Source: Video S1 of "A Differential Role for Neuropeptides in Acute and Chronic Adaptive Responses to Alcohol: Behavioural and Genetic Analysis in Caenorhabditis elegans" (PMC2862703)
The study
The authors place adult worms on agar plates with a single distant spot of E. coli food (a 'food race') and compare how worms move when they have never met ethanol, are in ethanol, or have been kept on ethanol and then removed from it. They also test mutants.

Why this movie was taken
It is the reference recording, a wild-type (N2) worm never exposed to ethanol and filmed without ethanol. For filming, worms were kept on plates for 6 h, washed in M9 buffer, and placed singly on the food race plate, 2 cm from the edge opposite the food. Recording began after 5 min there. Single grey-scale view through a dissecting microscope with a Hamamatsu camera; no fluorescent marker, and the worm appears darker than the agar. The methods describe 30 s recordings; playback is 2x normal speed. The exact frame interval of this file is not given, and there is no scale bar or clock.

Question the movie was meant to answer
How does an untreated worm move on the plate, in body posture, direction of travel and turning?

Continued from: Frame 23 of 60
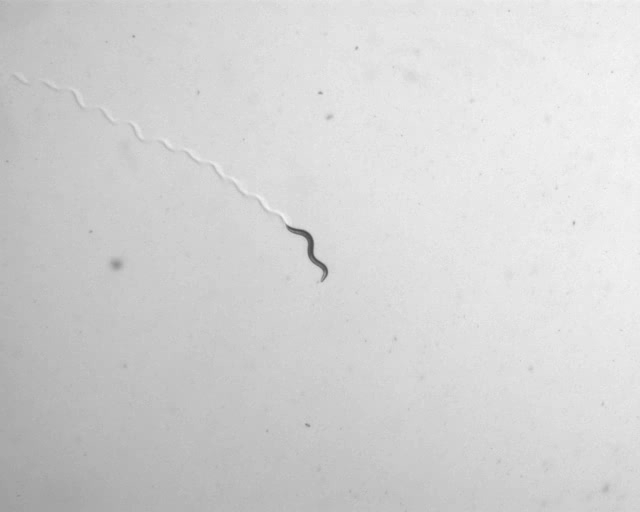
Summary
The worm ran forward, curved, then backed up and made a deep omega turn before running off another way. In the run it started alternating bends at its head and relayed them tailward. Head motor neurons (probably SMD and RMD) would switch sides, B-type neurons relay each bend, and D-type neurons relax the opposite muscle. The groove it pressed into the agar turned bends into thrust.

The notes stop at frame 23; the rest comes from the later frames. By frame 23 the tail had moved about two body lengths. Head cycles took about five frames at first and four later, with longer steps, so the run probably quickened. New bends lay about ten degrees off the older track from about frame 5, about 15 by frames 17–19 and about 40 by frame 23.

The worm nearly stopped at frames 25–27, with its head bent away from the steering side. It then reversed at frames 28–35, led by the tail, over about one body length, with bends travelling toward the head; A-type neurons probably drove this. At frames 35–36 the head curled deeply toward the steering side, met the body at 37, slid along it and emerged by 40. The tail left the loop by frame 43. The new run covered about two body lengths by frame 60.

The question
The movie answers for one worm. Posture: about two smooth waves along the body, with steeper head hooks, and coiling only in the omega turn. Direction: mostly forward with low slip, interrupted by one reversal. Turning takes two forms, a gradual curve (most plainly 18–23) and a sharp reorientation at 35–43. The new heading was about 115 degrees from the one before the reversal, settling near 140, almost opposite to the starting course.

An untreated worm can therefore make an omega turn, here following a reversal. In the companion movie of a withdrawn worm, one such turn begins without a reversal. Food is not visible, so neither turn can be tied to it, and one event gives no rate.

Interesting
1. The gradual curve and the omega turn bend to the same side. Spontaneous omega turns reorient worms ventrally (PMC5030097), so both may be ventral, perhaps through one shared bias. The shared side is clear; its identity and cause are guesses. Tests: mark the vulva, move the food, and silence SMD or RIV.

2. The omega turn follows a reversal of about a body length. In touch responses, omega turns are likelier after longer reversals (PMC3614513); no touch is seen here. Off food, early search often includes many reorientations (PMC12310198), so this could be search rather than a response to a cue. Test: repeat with and without food, imaging AVA and A-type neurons.

3. One head cycle advances the worm about 0.4–0.5 of a body length, close to the track's wave spacing, so slip is low. Odd-numbered frames carry longer steps in both forward runs and the reversal, so frame spacing is probably uneven. If 60 frames span 30 s, which is a guess, the rhythm is 0.4–0.5 Hz. I am fairly sure of low slip and unsure of the rate. Test: time-stamped tracking.

4. The head switches sides while the bend behind it persists (4, 19, 21). Other work finds rhythm generators in the body as well as the head (PMC5780042), but this movie cannot separate them. Test: calcium imaging with the mid-body held still.

